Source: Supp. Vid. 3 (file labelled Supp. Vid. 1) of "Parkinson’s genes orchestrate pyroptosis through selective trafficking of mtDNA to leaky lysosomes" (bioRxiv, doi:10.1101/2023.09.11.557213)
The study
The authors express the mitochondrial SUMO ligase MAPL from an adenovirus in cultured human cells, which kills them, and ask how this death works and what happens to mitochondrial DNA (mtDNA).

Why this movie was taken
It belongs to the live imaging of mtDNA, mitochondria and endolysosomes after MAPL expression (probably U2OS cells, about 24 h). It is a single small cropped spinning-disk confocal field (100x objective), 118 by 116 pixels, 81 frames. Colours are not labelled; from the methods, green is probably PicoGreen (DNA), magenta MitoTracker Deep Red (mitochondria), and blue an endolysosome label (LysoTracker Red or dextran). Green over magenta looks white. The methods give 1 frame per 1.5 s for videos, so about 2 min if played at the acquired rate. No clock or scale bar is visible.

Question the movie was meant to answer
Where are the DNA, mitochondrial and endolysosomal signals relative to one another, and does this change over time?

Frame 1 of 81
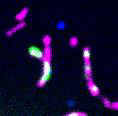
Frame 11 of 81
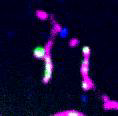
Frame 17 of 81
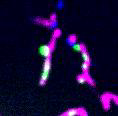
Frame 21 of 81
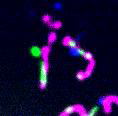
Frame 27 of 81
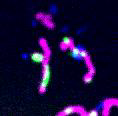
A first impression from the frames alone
Very large DNA masses coexist with ordinary nucleoids and DNA-free fragments in one patch of a fragmented network. Seen: the bud is filled with DNA signal, the lower arm holds a long continuous DNA stretch, and the hairpin end shows a large cap (frames 62-65). The neighbouring tubule has ordinary small spots and several fragments show none. Known: bulbs with clustered nucleoids are typical when Drp1 fission is lost, yet MAPL is reported to promote fission and the network here is short. Inference: nucleoids may be clustering by failed segregation, altered TFAM packing or local replication despite active division.

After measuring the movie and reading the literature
Oversized mtDNA masses beside ordinary nucleoids in MAPL cells
In one small patch of one cell forced to make the protein MAPL, three mitochondrial sites hold DNA masses larger than an ordinary spot, while a neighbour holds ordinary spots and two pieces show almost none; what the masses are, and whether MAPL causes them, is untested because no untreated live cell was shown.

Two tests this finding needs could not be run: a live control cell, which is not among the supplied movies, and unclipped or super-resolved images of the masses. Cause and mechanism are therefore untested.

What is seen holds. In one field of one MAPL cell, three DNA masses stand clear of ordinary nucleoids. The bud measures about 0.45-0.5 by 0.55-0.8 um, against 0.25-0.4 um for single spots, with 2.1-3.3 times the signal of the brightest spot (scale). The arm carries about 1.5 um of DNA signal but is hardly wider than a spot. The cap has 1.9-3.0 times the brightest spot. A neighbouring tubule keeps three to five separate spots, and two fragments show almost no green. Clipping makes the ratios approximate and may hide gaps.

Some striking moments are ordinary. The bud fades at frames 36-43 with its mitochondrial signal, as defocus predicts. Its green-only look at frame 21 fits a swinging object imaged one colour after another. The cap's loss at frame 66 is probably focus, but less surely, as magenta around it falls much less than green.

Both other movies, also MAPL, contain large masses beside single spots. Of four interior mitochondrial masses there, two resolve into two or three spots and two do not; none of the three here resolves. Crowded nucleoids below the resolution limit remain the leading explanation, at about 55%, because of the arm's single-spot width and those two examples. Truly enlarged nucleoids stay open at about 25%.

Whether MAPL matters cannot be decided. In the one fixed zoom shown for each, control foci of about 0.5-0.6 um exist and MAPL foci look no larger by eye. The supposed contradiction with active fission is weaker than stated: Drp1 overexpression is reported to give larger, clustered nucleoids with cytosolic mtDNA, fission loss also gives enlarged nucleoids, and unstressed A549 cells show similar unevenness.

In the single arm, MitoTracker falls below 0.8 of its flanks in 40 of 46 measured frames, but the minimum was searched for, six frames lack a clear dip and the whole-arm correlation is mixed.

Fig. 3G shows the masses without remark, and I found no nucleoid-size measurement in the passages read of the preprint or published version. What is left is a new example of a known appearance. Unclipped nucleoid volumes in live rtTA, ligase-dead and MAPL cells at 24 h would settle the link.

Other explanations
1. Truly enlarged or loosely packed nucleoids (replication or TFAM change), about 25%. For: compact bud, continuous arm, 5 of 7 masses never resolve. Against: 2 of 7 do; no TFAM or EdU label; clipping hides gaps.
2. Clustering caused specifically by MAPL, for example through DRP1, about 12%. For: the published version cites MAPL SUMOylation of DRP1 that stabilises the oligomer and keeps the constriction; Drp1 overexpression gives larger nucleoids (PMC6755992), so active fission is no contradiction. Against: no control or DRP1 test; in the one fixed zoom each of Fig. 2A, MAPL foci look no larger by eye than rtTA, where some reach about 0.5-0.6 um.
3. Mainly optical (stacked mitochondria, clipping, movement between exposures), about 8%. It explains green rims and frame-to-frame offsets, not a bud and arm kept over tens of frames in a sparse region.
DNA-poor fragments: fission between unevenly spaced nucleoids suffices; defocus may hide weak signal.

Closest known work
Nearest: PMC6755992 (opened by keyword). Drp1 overexpression in liver cancer cells gives larger nucleoids, described as clustering, with cytosolic mtDNA. Same: large DNA masses with active fission and mtDNA release. Differs: Drp1, not MAPL; no lysosome imaging in the passages read. Left as new: only the live example in a MAPL cell, with large, ordinary and DNA-poor mitochondria side by side.
PMC8610998 (opened by keyword): DRP1 and MYH14 mutants have enlarged nucleoids, probably unresolved mtDNA clusters, seen with PicoGreen. Differs: loss of fission, perinuclear.
PMC7993880 (opened by keyword): unstressed A549 cells carry bulbs of discrete nucleoids with few cristae beside normal tubules. Differs: bulbs over 500 nm, up to 5 um.
PMC9640553 (opened by keyword): mtDNA damage leads to VPS35-endosome removal of nucleoids; passages read do not describe large masses.
PMC12527936 (opened by keyword): published version of the source.
PMC11970507 (abstract only): mtDNA stress and retromer.

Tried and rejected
- Duplicate or spliced frames: none.
- Bud vanishing (frames 37-43) as DNA release: rejected; magenta falls with green.
- Bud losing mitochondrial signal at frame 21: rejected; the bud swings across the shaft between frames 20 and 21 and a lag between colours explains it.
- Resolving nucleoids inside this movie's masses: did not succeed (0 of 3); clipped, and few unclipped arm frames, mostly out of focus.
- My first statement that 'several' masses in the other movies separate was too broad: it is 2 of 4 interior masses; probability lowered.
- Nucleoid copy number from intensity: not attempted, display-scaled.
- MitoTracker dip: 40 of 46 frames in one arm; poor cristae, low potential, dye interference and crowding cannot be separated, and the correlation test was mixed.
- Searches on intercalating dyes gave no direct test of dye-induced clustering.

